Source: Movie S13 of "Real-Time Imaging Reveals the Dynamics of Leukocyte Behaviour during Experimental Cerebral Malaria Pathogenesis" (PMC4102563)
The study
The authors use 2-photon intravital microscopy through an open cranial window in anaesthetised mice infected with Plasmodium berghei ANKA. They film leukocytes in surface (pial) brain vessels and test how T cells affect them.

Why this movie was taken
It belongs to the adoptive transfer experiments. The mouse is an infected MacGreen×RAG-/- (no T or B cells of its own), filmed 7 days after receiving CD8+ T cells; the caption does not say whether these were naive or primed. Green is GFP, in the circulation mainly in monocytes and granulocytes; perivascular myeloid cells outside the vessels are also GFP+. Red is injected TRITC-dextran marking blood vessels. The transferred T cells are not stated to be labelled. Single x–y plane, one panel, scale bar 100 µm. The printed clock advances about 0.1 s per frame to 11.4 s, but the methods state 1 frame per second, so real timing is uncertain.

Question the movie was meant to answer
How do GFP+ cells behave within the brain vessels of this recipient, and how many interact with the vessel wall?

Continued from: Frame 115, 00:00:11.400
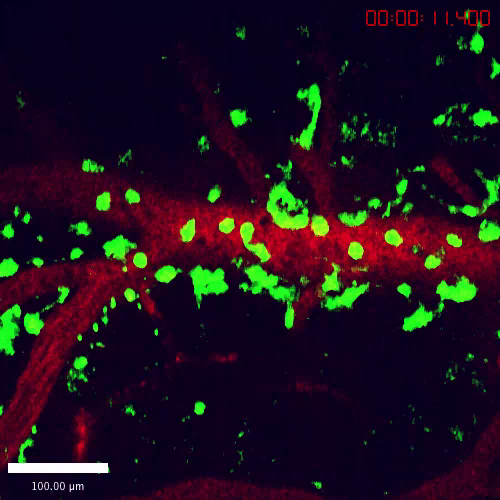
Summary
Circulating GFP+ leukocytes, most likely monocytes, exchange between flow, rolling and firm adhesion in these pial vessels, while perivascular myeloid cells stay outside the wall. At the start (0.0 s), about ten rounded leukocytes already lay within the TRITC-dextran-filled lumen. Eight kept essentially the same places to 11.4 s (about 114 s at 1 frame/s), which probably required integrin bonds to activated endothelium.

Other cells kept moving. Rollers passed down the lower branch throughout. One main-vessel cell slid past its neighbour and was lost by 2.0 s. Others settled at the upstream edge of a perivascular cluster, beside a tributary mouth, and left it in stop-and-go fashion at about 3.2-5.0, 5.6-6.8 and 8.8-10.3 s, when at least three formed a loose train. They slipped past bound cells without dislodging them, as expected when wall bonds repeatedly break and re-form. Near the end, a bound junction cell slid toward the lower branch, and an arriving cell nearly stopped in the upper-left branch. Dextran stayed largely intravascular, with no gross leak. Moving cells and lengthwise dextran streaks indicate continuing flow; the brighter plasma patches at about 3.5 and 7.0 s coincide with focus shifts.

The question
The movie answers it partly. Most GFP+ cells visible in the main vessel interact with the wall. Comparing 0.0, 3.3, 5.3, 7.4 and 11.4 s shows eight persistently bound cells (seven in the main vessel, one in the upper-left branch) and a ninth released only at the end. At least five others probably rolled or paused; the best evidence is 2.3-5.0, 5.5-6.8 and 8.8-11.4 s.

In the study's companion movies, a saline recipient shows no lasting GFP+ cell in its main vessel, only brief streaks, and a moderate CD8+ recipient holds about five or six. This field therefore shows more adhesion than either, which fits a CD8+ effect, but one field per condition cannot prove it. Counts are minimums: one plane is filmed, overlap hides identities, and fast cells may escape detection. Timing uncertainty leaves speeds and adhesion duration open, and the T cells are unseen.

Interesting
First, bound leukocytes creep. Between 0.0 and 7.4 s the junction cell shifts about 7 µm toward the lower branch, before its release. By 11.4 s, some main-vessel cells have shifted 6-8 µm the other way, and a strand joins two that initially touched, while perivascular cells stay within about 1-2 µm. Adhesion may slip under shear, stretching a tether, or cells may crawl. Confidence is moderate. Registered z-stacks with LFA-1 or Mac-1 blockade would test this.

Second, one tributary seems to feed a capture site. At 2.3-2.5, 6.7-6.9 and 10.6-10.7 s, a GFP+ cell in the upper tributary is followed one or two frames later by new GFP at the cluster's upstream edge; two other arrivals there, at 5.5 and 8.2 s, had no visible source. Slow or disturbed flow at the mouth may let cells tether, or macrophages may induce local chemokines or adhesion molecules. Confidence is moderate for the supply and low for what captures the cells. Flow mapping, VCAM-1 labelling and local macrophage ablation would separate these.

Third, cells move from the upper-left branch and the tributary into the main vessel, while others leave the junction by the lower branch. This suggests diverging flow, unusual for a simple venule. Leukocyte adhesion in most tissues is restricted to postcapillary and collecting venules [PMC5438556], so interconnected veins are likelier than an arteriole. Confidence is moderate. Line scans of red cells and arterial-wall labelling would settle it.

